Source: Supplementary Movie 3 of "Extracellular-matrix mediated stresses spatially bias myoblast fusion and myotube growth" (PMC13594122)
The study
The authors culture primary muscle progenitors (myoblasts) from the hindlimbs of 11-day-old chicken embryos on soft, fibronectin-coated silicone gel (PDMS, 15 kPa). They film the cultures as myoblasts differentiate and can fuse into multinucleated myotubes, and ask how cell alignment, contractility and the extracellular matrix relate to this process.

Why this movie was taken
It is the drug-treatment movie, made to perturb actomyosin contractility. Cells were treated with blebbistatin, an inhibitor of myosin II, when switched to differentiation medium about 6 h after seeding. The study used 5, 10 and 20 µM; the dose in this file is not stated. One panel, greyscale phase contrast, no fluorescent marker; no untreated control is shown alongside. Large fields were filmed at 10x, with images taken every 20 min; the movie is described as covering 48 h. The printed clock (hours:minutes) runs from 00:00 to 44:20 in the usable frames. White scale bar 500 µm.

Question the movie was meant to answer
How do the shape, length and arrangement of the cells change over about two days when myosin II is inhibited?

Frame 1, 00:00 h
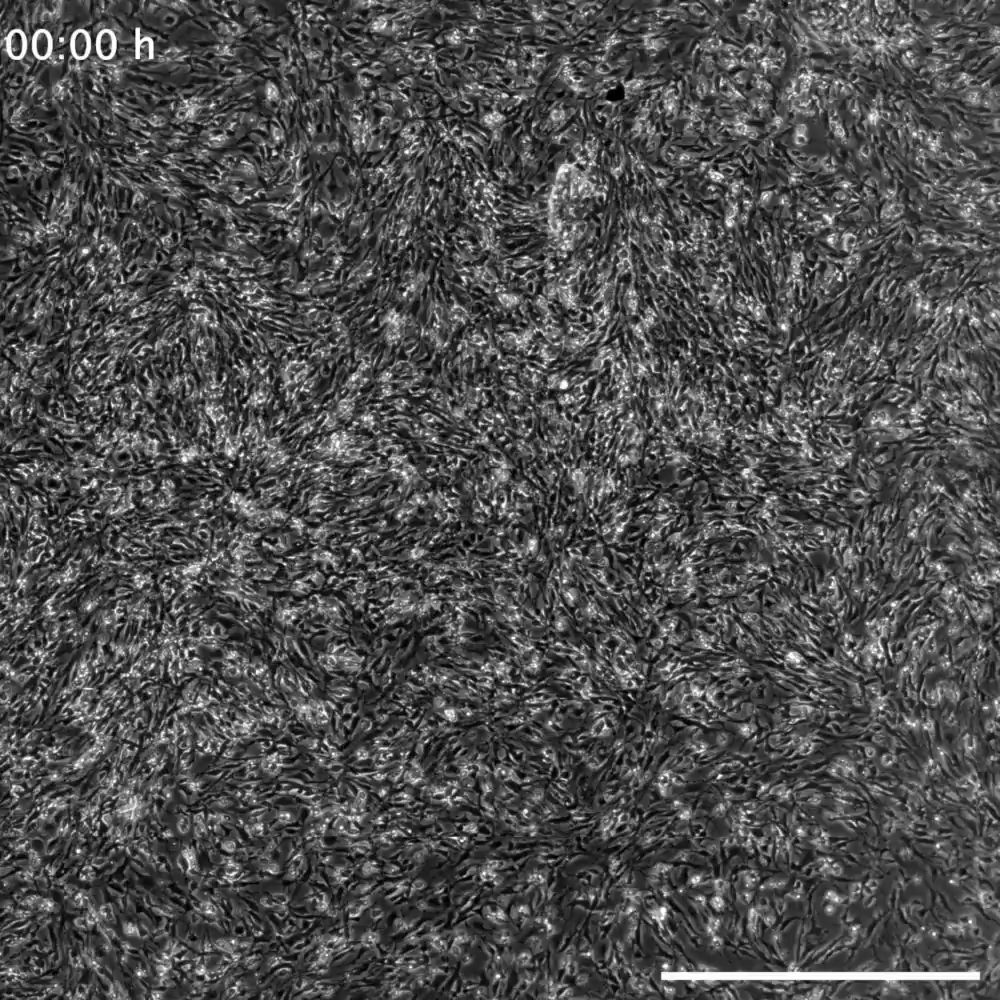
Primary chick myoblasts are spread here as a dense sheet on soft, fibronectin-coated gel, at the stage when they normally leave the cell cycle, line up and begin to fuse. A myoblast grips fibronectin through integrins, and myosin II pulls on its actin filaments, which tensions the cell, retracts its tail as it crawls, and loads the matrix and its neighbours. In other muscle cultures, spindle-shaped cells packed together align side by side, then fuse end to end or into growing myotubes. Blebbistatin holds myosin II in a weakly actin-bound state, so the experiment asks how much shape and order survive with reduced contractility; actin polymerisation can still push out protrusions.

At the start the cells are mostly short, slender spindles, roughly 30–60 µm long, and neighbours already share a direction within patches of one to a few hundred micrometres. Those patches meet at different angles, so there is no common axis across the sheet. This local order probably arose from crowding during the hours after seeding, before the drug could act for long. Small areas of gel are still bare, especially where cells are sparser, and scattered rounded, phase-bright cells may be loosely attached, dividing or dying. No long myotubes are evident, though nuclei cannot be counted at this magnification.

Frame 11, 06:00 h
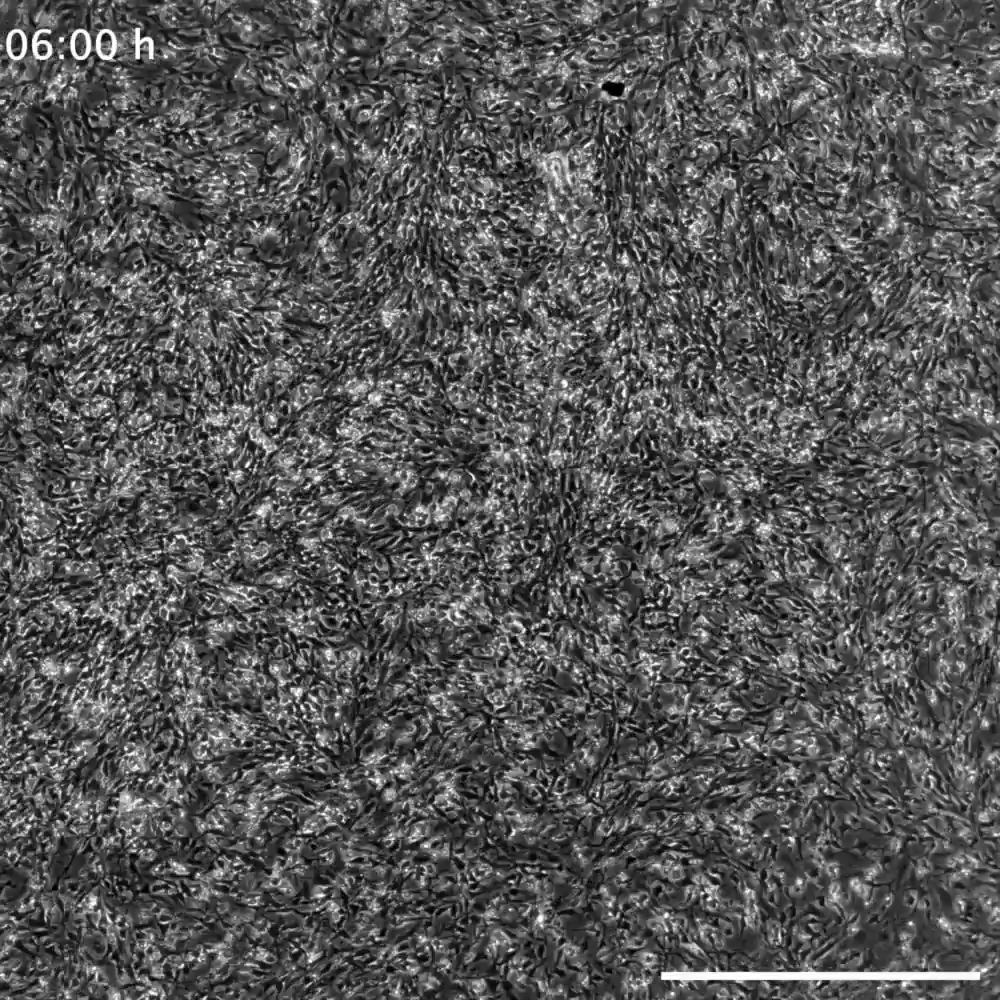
The myoblasts stay motile and exchange neighbours, but they do not lengthen into a more ordered sheet. Most are still short spindles, many looking stubbier and more tightly packed than at the start, and runs of parallel cells are shorter over much of the sheet. Alignment weakens here without being redrawn. Cells move enough that little of the fine pattern is recognisable after two hours, yet local direction over about 80 µm still matches the start well after six (correlation about 0.8). Cells entering a patch therefore probably take on its existing direction. Most of the weakening comes in the first four hours, with no sudden retraction.

With myosin II inhibited, actin-driven protrusion can probably still move cells, while weaker pulling makes it harder for them to hold a polarised shape and turn their neighbours. Crowding could also shorten the spindles: some bare gel in the sparser regions has filled in, through spreading, migration or division, which this sampling cannot separate. The study's untreated culture shows no such fall over its first hours, but it starts far sparser and almost unaligned, so the drug's share remains unknown. No long myotubes are evident, which may simply reflect the early stage.

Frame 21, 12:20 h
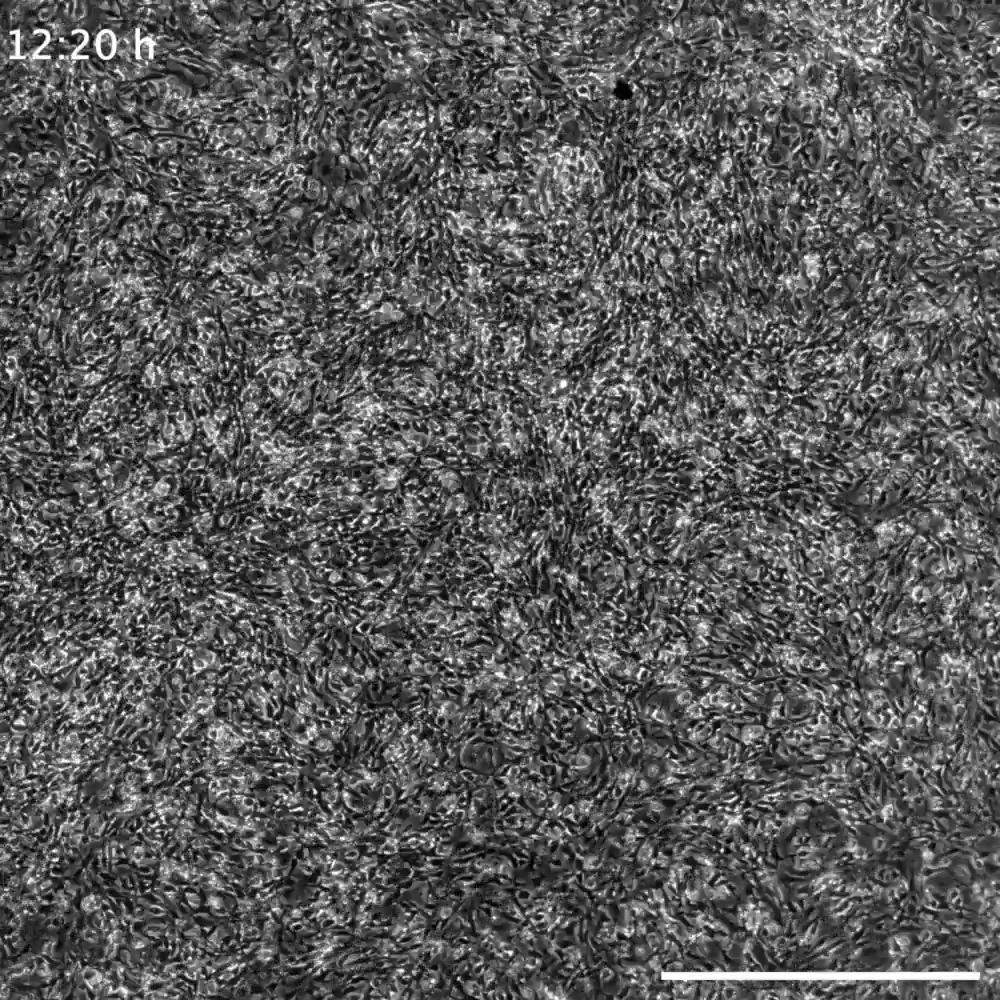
The myoblasts keep exchanging neighbours within a nearly closed sheet, but six more hours have not brought longer cells or wider order. Most remain short and stubby, and clear parallel runs usually span only a few to perhaps ten cells. Alignment has weakened a little further, yet the map of directions is inherited rather than remade: direction over about 80 µm still correlates at about 0.77 with that at 06:00 and 0.70 with the start. Individual runs bend and blur while the patch around them keeps its course, and some streams survive near the centre.

Packing alone can turn a newcomer parallel to its neighbours, which may explain how direction outlasts the cells' positions. With myosin II inhibited, cells probably transmit less pull through their adhesions and matrix, so a local direction is kept but poorly strengthened or passed on. In several places short spindles curve around broad, flat, pale areas. These may be thinly spread cells, either myoblasts with low tension or fibroblasts carried over from the muscle; phase contrast cannot tell.

The sheet stays attached, with no widespread rounding or detachment, which argues against gross toxicity. Long myotubes are still not evident, though fusion of a few cells would be missed here.

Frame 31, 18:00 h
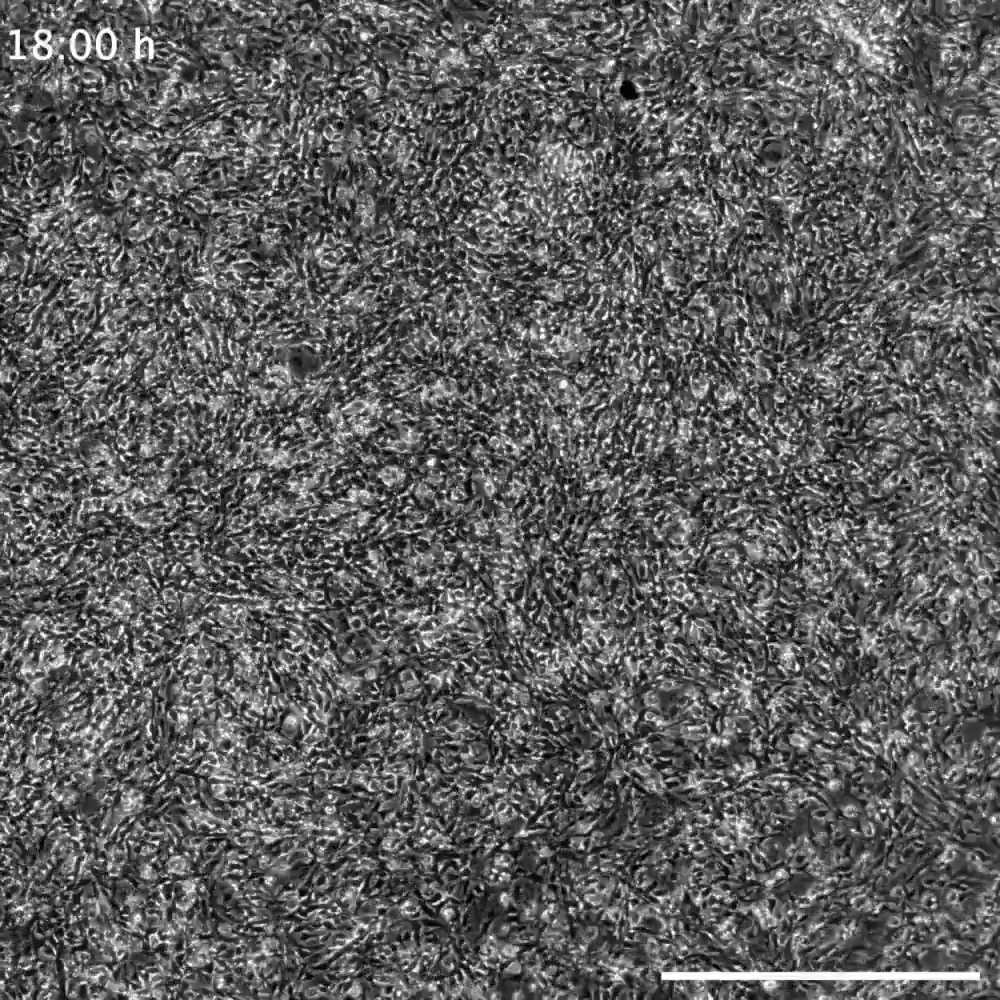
The myoblasts keep trading places in a packed sheet, and its small aligned patches neither merge nor strengthen. Most cells are still short spindles, now looking more like a dense mosaic of small, stubby bodies in the central area. The stream near the centre remains traceable but looser, while other short parallel runs appear elsewhere. The underlying directions drift only slowly: over about 80 µm they correlate at about 0.75 with those at 12:20, although the cells themselves have rearranged. Crowding probably keeps each newcomer roughly in line with its neighbours, while weak pulling cannot sharpen that order or spread it. Differentiation itself may still be proceeding, since phase contrast does not show muscle gene expression.

One local exception lies at the upper edge, where a diffuse phase-bright patch gradually narrows into a compact streak. Cells are probably piling up or the layer is buckling there; residual myosin activity could contribute, but crowding or trapped dead cells could do the same.

The flat, pale areas shift and change size, which fits spread cells moving or being covered by neighbours. Long myotubes are still not evident after 18 hours.

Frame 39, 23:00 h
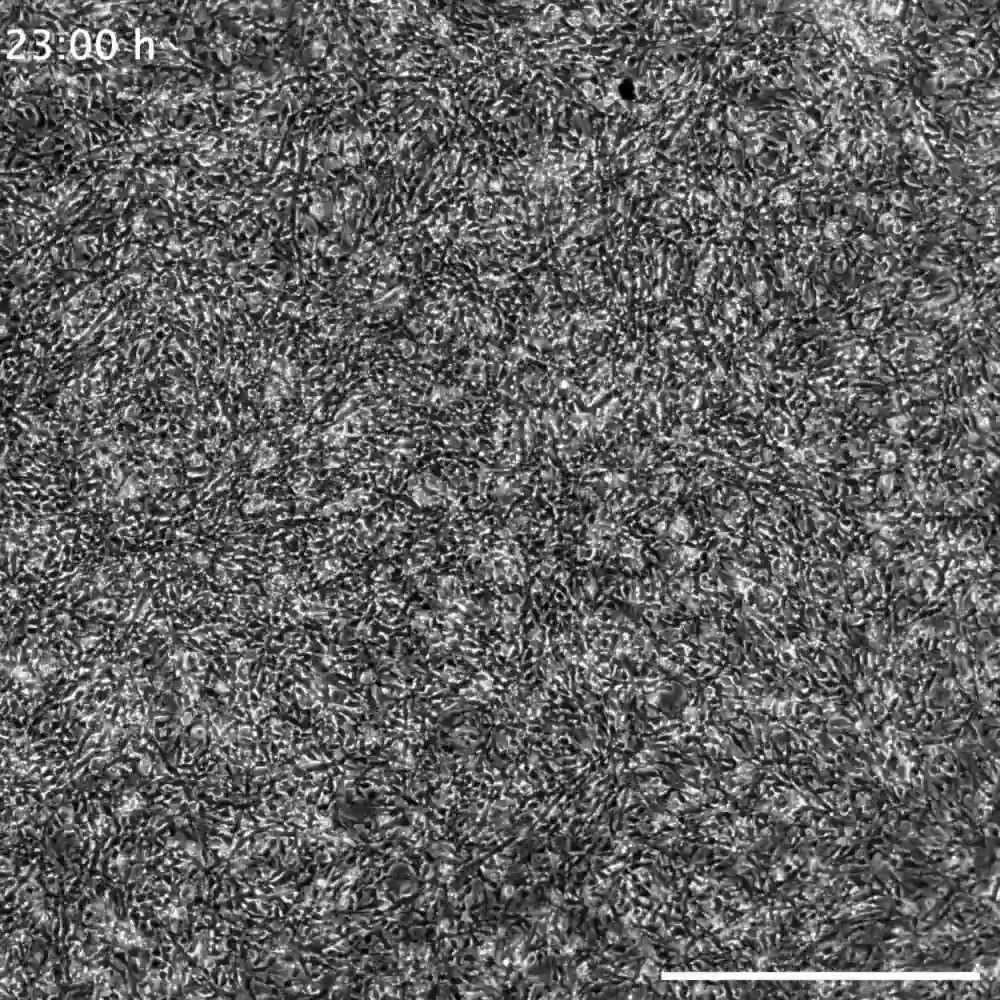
The myoblasts keep remodelling a closed sheet whose alignment is weak but whose map of directions persists. Over about 80 µm, directions correlate at about 0.8 with those at 18:00 and still at 0.56 with the start, so the sheet carries an inherited pattern while its cells and short files turn over. In the lower left, a narrow file of slender parallel cells breaks up within about two hours and short, stubby cells replace it. The old central stream is now hard to trace by eye, while new short runs form elsewhere. Crowding probably keeps cells near the local direction, but with myosin II inhibited that order lacks the sustained pull that would sharpen and extend it.

A few thin, dark strands now cross the upper left; they could be slender cells or spindles lined up end to end, and phase contrast cannot show whether any have fused. No broad myotubes are evident.

The compact bright streak at the upper edge has spread out again, so it was not a lasting contraction or fold. Some flat, pale areas have filled in and others have opened, with the sheet still attached.

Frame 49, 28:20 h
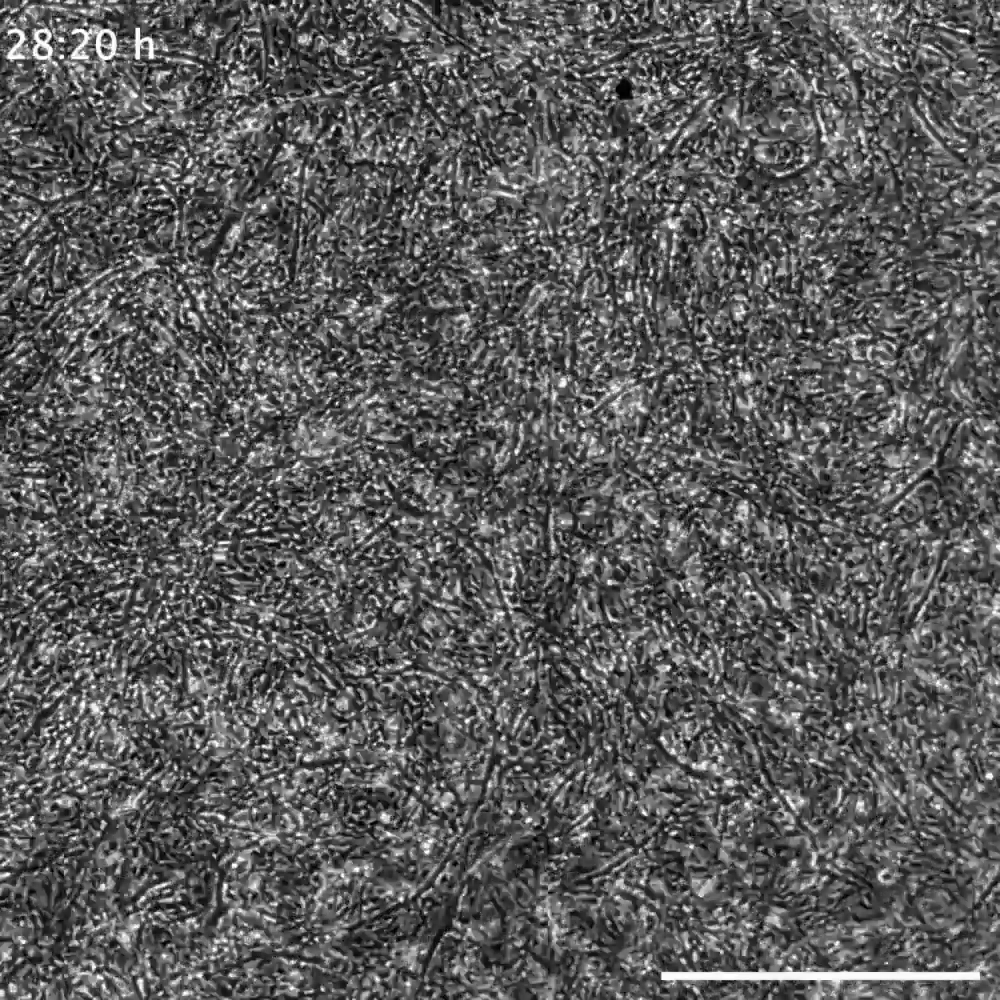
The myoblasts have begun to make long, smooth cells within the weakly ordered sheet. From about 25–26 hours, slender strands emerge among the short spindles in several places. By now many reach roughly 100–250 µm, several times the length of a starting cell. Strands near the right edge and in the upper left stay recognisable for two hours or more, outlasting the short-lived files seen before, and one on the right now looks forked.

These are probably early myotubes, made as differentiated cells fuse end to end or join a growing tube. Single stretched cells or unfused chains remain possible, because nuclei cannot be counted. If they are myotubes, reduced myosin II activity has not blocked fusion here, though the dose and residual activity are unknown. That fits mouse C2C12 cultures, where blebbistatin lowered the fusion index from 38% to 29% without abolishing fusion (PMC6820726).

The strands point in many directions, and one curves around a small round region in the upper right. Cells can therefore elongate without a shared axis, as expected if each strand follows its local patch. Most of the sheet is still short cells. Softer focus in the latest frame does not explain the strands, which were visible before it.

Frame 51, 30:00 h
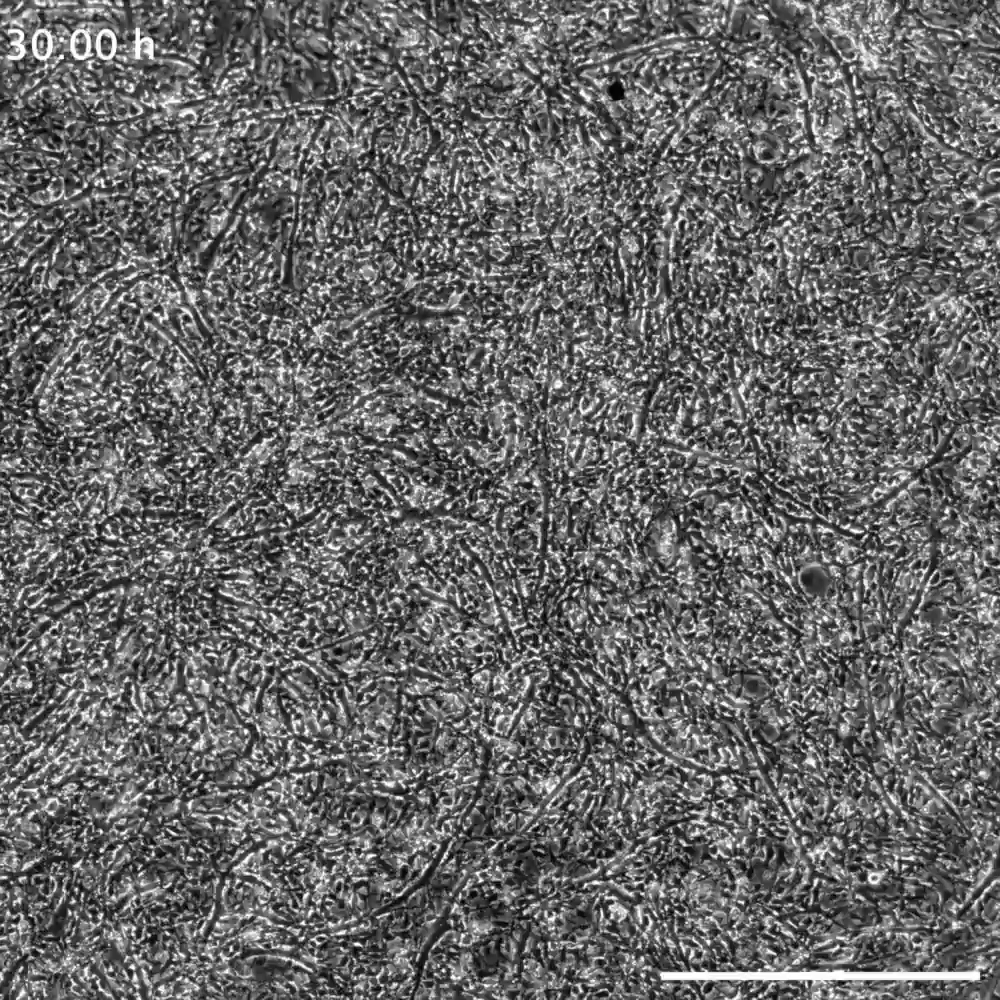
The myoblasts keep adding to the long-cell population, and the strands are now smoother and more continuous, which strengthens the case for early myotubes. Several reach about 200–300 µm. In the lower middle, neighbouring slender segments give way to one smooth curved strand roughly 300 µm long. Another, lower right of centre, becomes a continuous arc. Both can be followed through the interval. Sharper focus exaggerates the gain from 28:20, but strands still become more numerous and distinct between 29:00 and 30:00.

This is what end-to-end fusion, or recruitment of cells to a growing tube, would probably look like. Membrane joining itself cannot be seen. Myosin II inhibition evidently does not stop elongation here, although it may slow it.

The strands still bend and cross without a common axis, and short cells fill the space between them. Long cells may pass on direction poorly when contractility is low. A few smooth, rounded bodies, one about 45 µm wide on the right, could be swollen or detaching cells.

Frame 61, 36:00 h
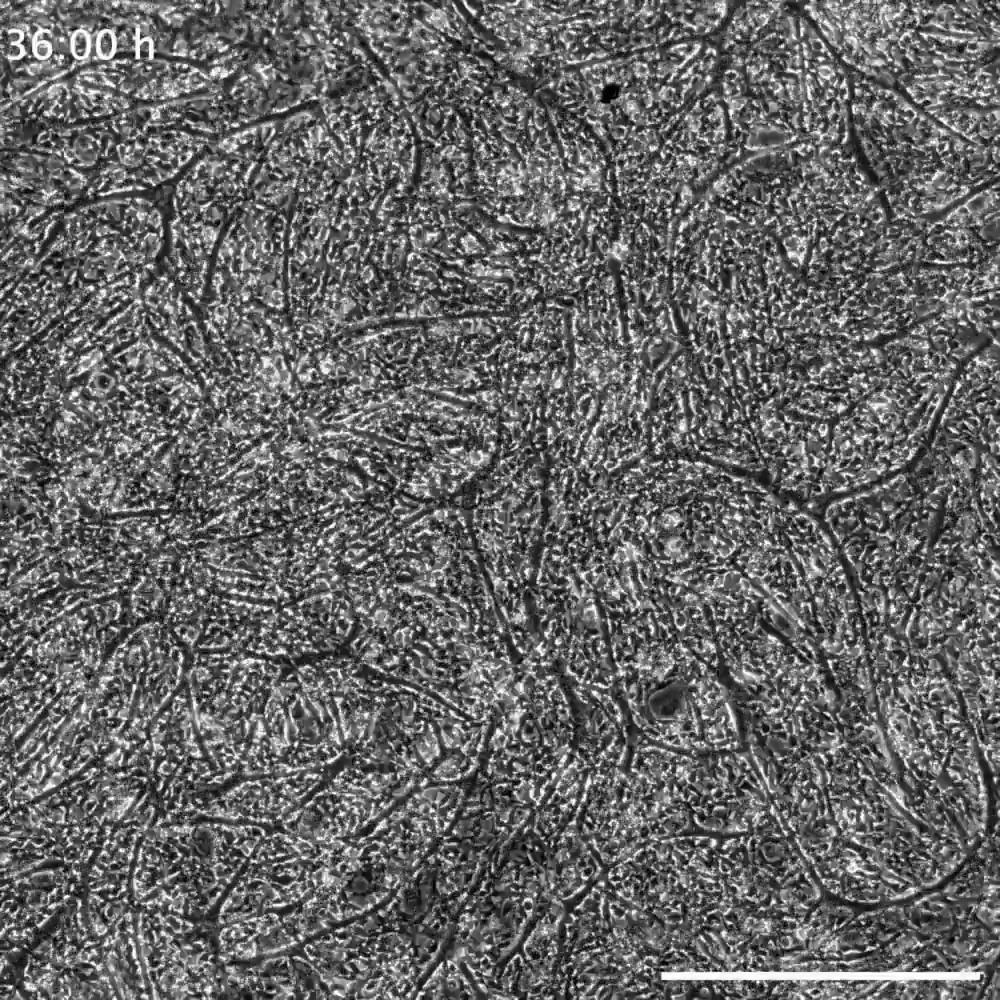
The long cells are now connecting into branched structures, which fits a shift from elongation to growing early myotubes meeting and probably fusing with one another. Right of centre, two strands meet by about 31–32 hours. A third runs down from the same point and thickens over the next few hours, making a Y with arms roughly 200–400 µm long. In the lower right, a descending strand and a curved one become continuous by about 34–36 hours, in a path of around 700 µm. Another three-armed junction forms in the upper left and then slims. Contact or overlap without shared cytoplasm could look the same.

Strands lie closer to the direction their patch had at 23:00 than chance allows (typically 27° away, against 45°), so tubes probably inherit the local direction and meet at wide angles where patches differ. In the study's untreated culture, long cells at this clock time lie side by side in bands several hundred micrometres wide, where end-to-end joining is probably easier. Weak tail retraction under blebbistatin could add branches, as could freer fusion, which raised branching when TGFβ signalling was blocked in mouse and human cells (PMC7854756). Many strands are also thicker, as expected if they recruit neighbouring cells. Short cells still fill the meshes, without a common axis.

